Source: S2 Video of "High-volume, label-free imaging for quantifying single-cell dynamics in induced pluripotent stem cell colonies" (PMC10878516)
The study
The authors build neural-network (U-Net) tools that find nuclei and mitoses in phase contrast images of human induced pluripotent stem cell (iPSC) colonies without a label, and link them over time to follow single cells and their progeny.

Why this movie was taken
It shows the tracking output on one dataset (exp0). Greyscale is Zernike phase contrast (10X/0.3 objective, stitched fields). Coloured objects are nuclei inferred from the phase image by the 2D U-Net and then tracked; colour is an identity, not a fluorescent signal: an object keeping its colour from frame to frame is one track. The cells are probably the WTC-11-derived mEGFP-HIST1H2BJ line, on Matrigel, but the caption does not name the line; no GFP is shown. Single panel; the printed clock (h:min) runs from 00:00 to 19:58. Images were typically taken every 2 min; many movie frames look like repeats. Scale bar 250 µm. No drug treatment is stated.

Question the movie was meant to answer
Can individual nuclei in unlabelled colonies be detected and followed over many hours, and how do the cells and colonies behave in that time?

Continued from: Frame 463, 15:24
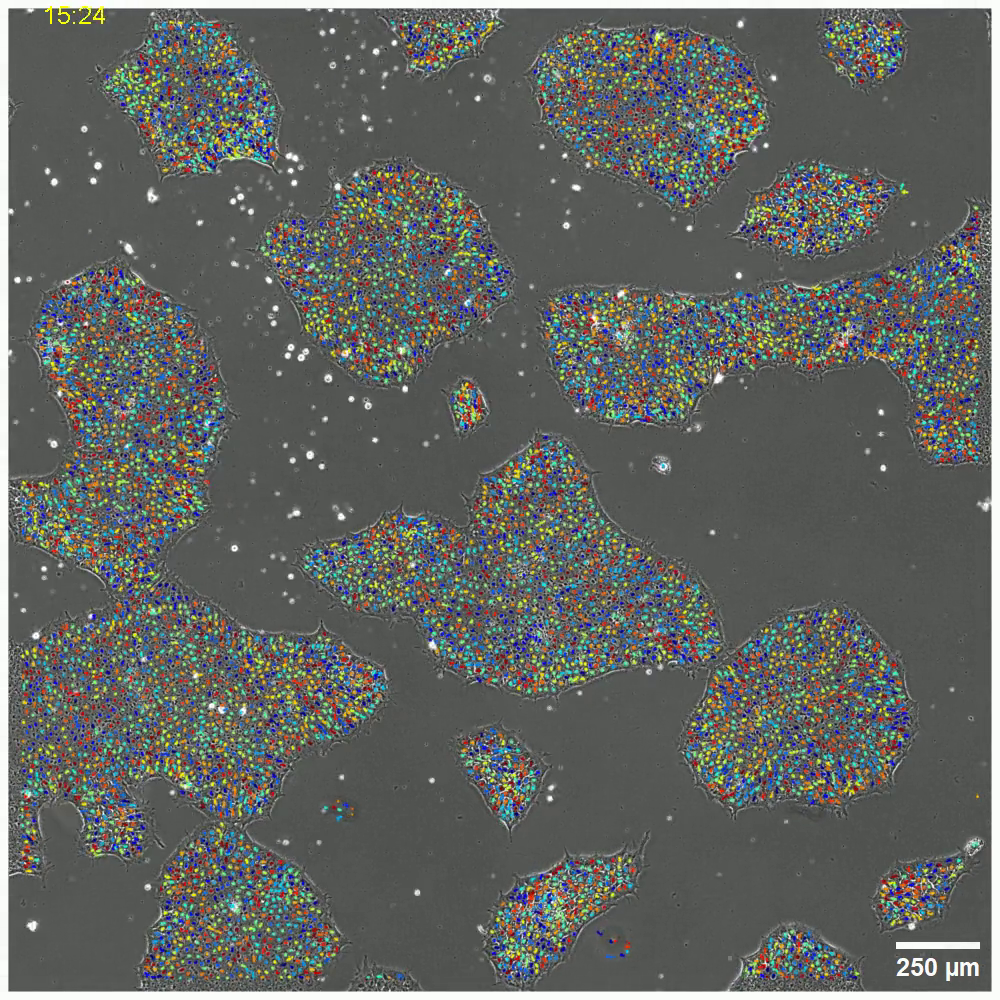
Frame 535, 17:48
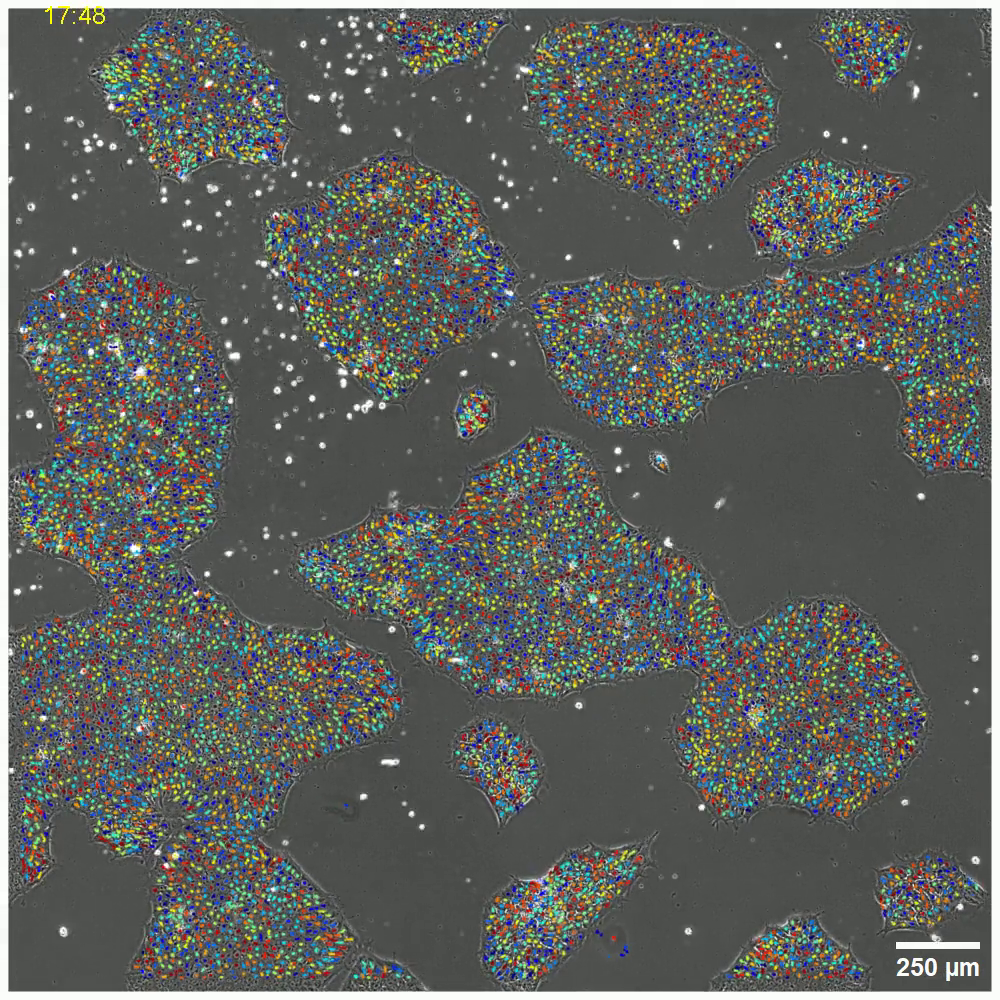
The rim cells turn two recent touches into continuous epithelium. The contact I left uncertain between the triangular group and the large rounded colony was real or nearly so: it broadens gradually into a neck many cells wide, still flanked by clefts. Below the large lower group, the apex contact widens faster, and the cleft beside the small hanging lobe nearly seals too. Two fronts meeting at a sharp corner probably give rim cells a short gap to cross. The neck to the long colony also keeps widening.

Two new links to the chain begin as thin processes. The small colony above it bridges the gap by about 16:48, and cells move into that bridge from about 17:30. The two-lobed colony, now rounded, touches the chain's end by about 17:20, but no nuclei have entered the link by 17:48. Processes probably make the first cadherin contacts before cell bodies follow.

The last isolated round cluster becomes angular and pointed, so it is probably alive and spreading late. Unmerged colonies gain another 10–15% in area.

Loose phase-bright bodies increase from about 90 to 130, mostly around the upper-left colonies, and keep shifting position, so they are probably floating dead or shed cells. Shedding and drift both remain possible, but the sheets stay intact.

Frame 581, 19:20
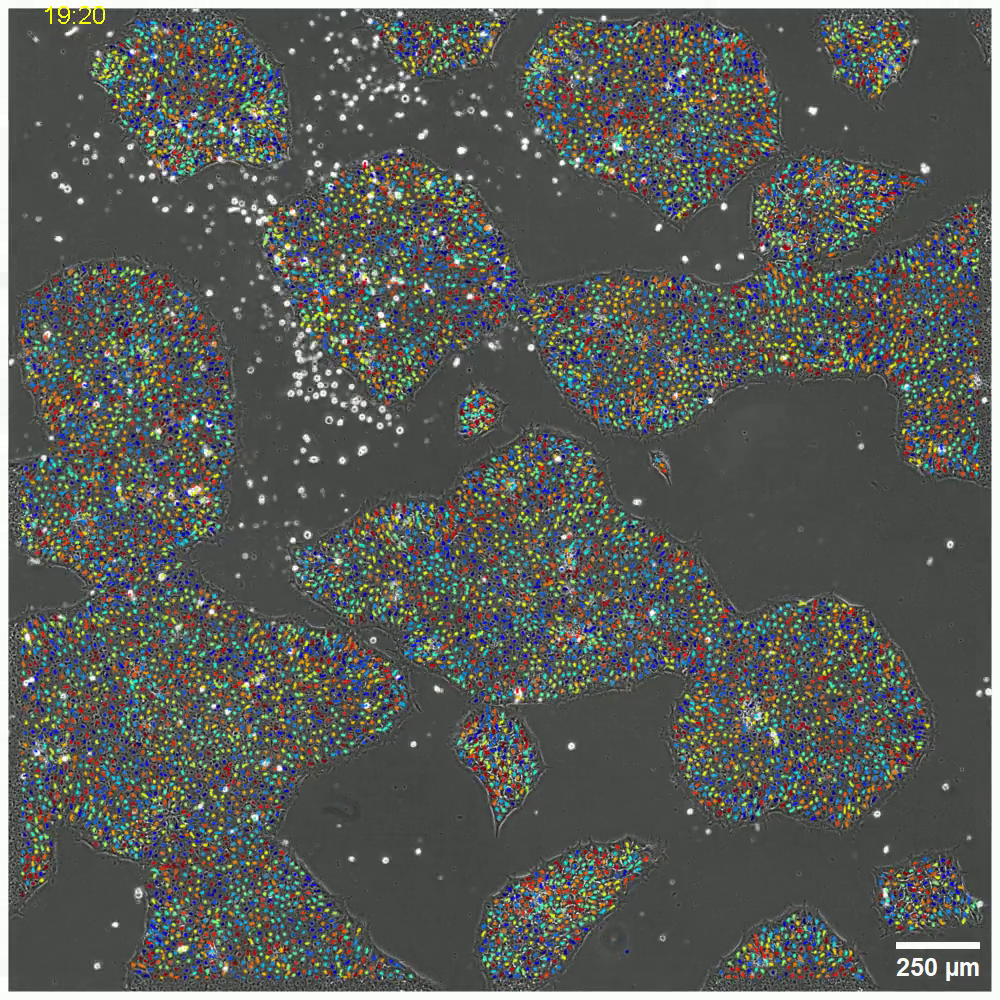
The rim cells are linking most of the remaining neighbours into one network. The small colony above the chain turns its new bridge into a broad neck, from about 45 to 180 µm, with a cleft beside it. The link between the rounded two-lobed colony and the chain fills with nuclei by about 18:18 and reaches roughly 55 µm, so it is a real but still narrow bridge. The small colony beneath the triangular group meets its underside at about 19:00. Its opposite end was drawn to a point before that contact, so cells gripping the Matrigel probably stretch it as its body advances, with any pull from the new junction coming later. Thin processes cross from the triangular group to the large lower group from about 18:40, and by 19:20 the facing margins appear to touch around a narrow slit.

Older joins mature more slowly: cells fill the seam below the lower group, and the neck to the rounded colony broadens slightly.

Loose round bodies gather beside the two-lobed colony, thin out and gather again, which favours drift of unattached cells over local death there. Some lie over the sheet, which stays intact.

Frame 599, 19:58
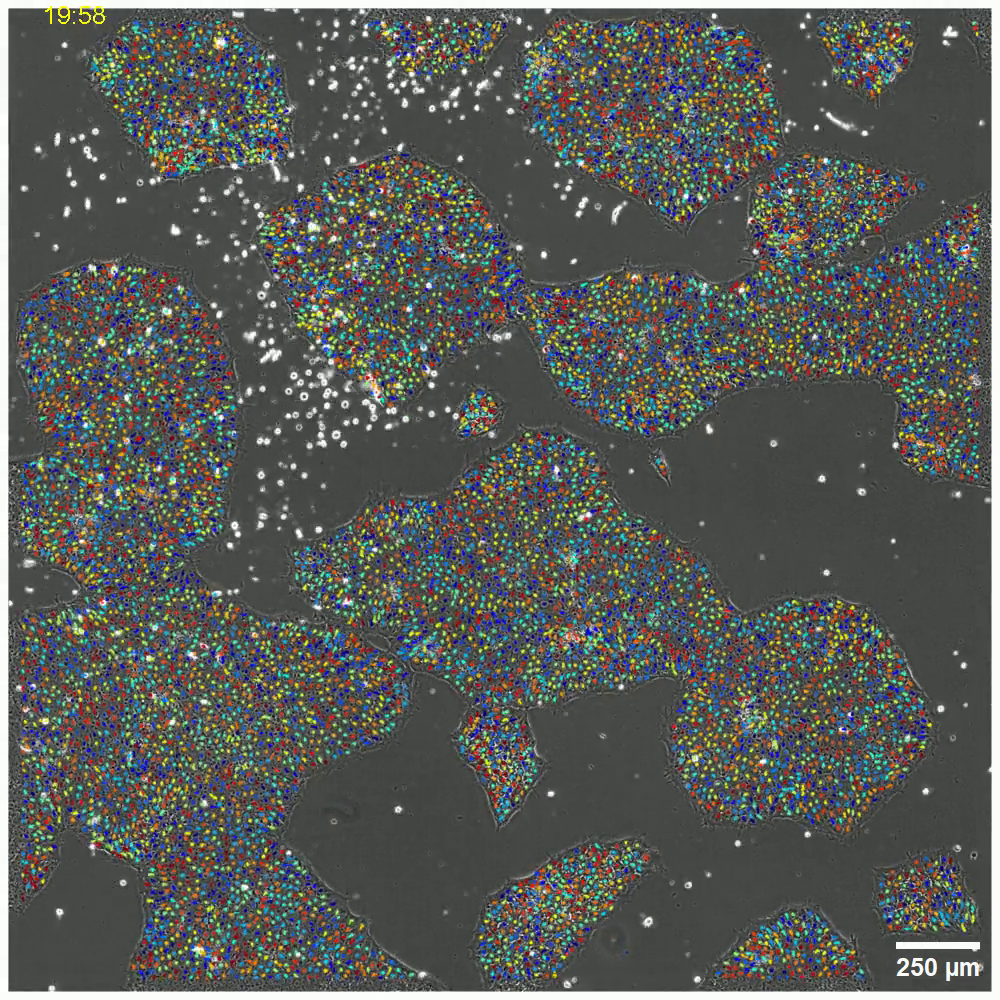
The rim cells keep broadening the newest contacts, and no sheet visibly separates. The small colony beneath the triangular group widens its narrow touch from about 20 to 45 µm, while its pointed far end shortens slightly, as expected if the new junctions are drawing it in as its trailing adhesions release. The small colony above the chain broadens its join and shortens the cleft beside it, and on its other side its rim closes up to the large colony near the top until they appear to touch. The triangular and large lower groups now appear to touch at their nearest corner, though a slit remains alongside. The two-lobed colony's bridge to the chain also widens, from about 55 to 70 µm, but stays the narrower link.

Loose bodies shift between frames and some smear into short streaks, strengthening the case for unattached cells or debris drifting in the medium; their source remains unknown.

Over 20 hours, the colonies both merged and grew: the ones that stayed separate until late more than doubled in area. Between 06:36 and 17:18 their detected nuclei increased about 1.4–1.8-fold while nuclear density fell by about a fifth, so cell number probably drives most of the growth and flattening adds the rest. Individual lineages remain unverified.

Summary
Human iPSCs grow as epithelial sheets. Their rim cells crawl on Matrigel, and new contacts, probably E-cadherin junctions under actomyosin tension, become continuous epithelium. At 00:00 the colonies are mostly separate. The three-lobed group encloses a hole that has nearly sealed by 02:56. Two side-by-side colonies zip together between 04:30 and 05:20, and a stretched pair joins a third colony by about 08:06. Rim cells bridge the long colony to the lower group between 11:26 and 11:48, and the oval colony joins the triangular group at about 12:10. By 17:48 the triangular group has also joined the rounded colony and two more neighbours have reached the chain by thin processes. At 19:58 broad sheets are linked across much of the field.

The colonies also grow substantially. Three large ones that stay unmerged until late expand about 2.3- to 2.8-fold between the first minutes and 17:48, with little gain from about 02:00 to 04:00 and steady gain afterwards. From 06:36 to 17:18 their detected nuclei increase about 1.4- to 1.8-fold while nuclear density falls by about a fifth. Proliferation therefore probably supplies most of the area and flattening the rest, although better detection in thinner sheets may inflate the count.

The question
The movie answers the question partly. It clearly shows widespread nuclear detection without a label: inferred nuclei fill the colonies throughout, even after merging. Errors remain. Some objects mark debris, most plainly at 06:36 and 10:44, and cells at the field's edge are left unmarked. Most loose bodies at 17:48 and 19:58 are correctly left out.

Colony behaviour is clear: sheets expand, remodel their margins and merge. Short-term following works: about nine in ten objects have a same-coloured object within about 7 µm in the next 2-min frame, against fewer than one in five by chance. In the paper's closer view of part of this field (S3 Video), roughly 40–60% of objects keep an unbroken colour path for two hours in the two early stretches examined. That supports following many cells over tens of minutes to a few hours. It does not prove identity, because colours repeat and one identity can spread over several fragments of a bright body. Whole 20-h tracks and the linking of daughters to mothers would still need checking against labelled nuclei.

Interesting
1. Junctions mature at different rates. One early point-to-point bridge stays narrow for over two hours, whereas the oval colony broadens its wider contact in about 40 min, and one pair appears to touch near 05:20 and parts again before fusing hours later. Contact width, tension or adhesion might set the rate. I am fairly sure of the difference, but not of its cause. Measuring neck width over many fusions, with cadherin and myosin reporters, laser cuts and mild ROCK inhibition, would test this.

2. A small cluster stays mostly round until about 14:00, becomes angular by about 16:40 and is spindle-shaped by 19:20; another had elongated by 04:04. Such clusters may be viable but slow to spread, which weakens my "dying" reading. I am fairly sure of the shape change, less sure of its meaning. A viability dye and a denser Matrigel coating would test it.

3. Loose bright bodies increase gradually from about 70 at 12:52 to about 200 at 19:58, mostly around the upper-left colonies, while the sheets stay intact. Nearly all change position within two minutes. Crowded sheets may be shedding cells, or flow may be gathering debris. I am sure of the build-up, not its source. Annexin V or caspase imaging, tracking bodies back to their origin, and a medium change would separate these.

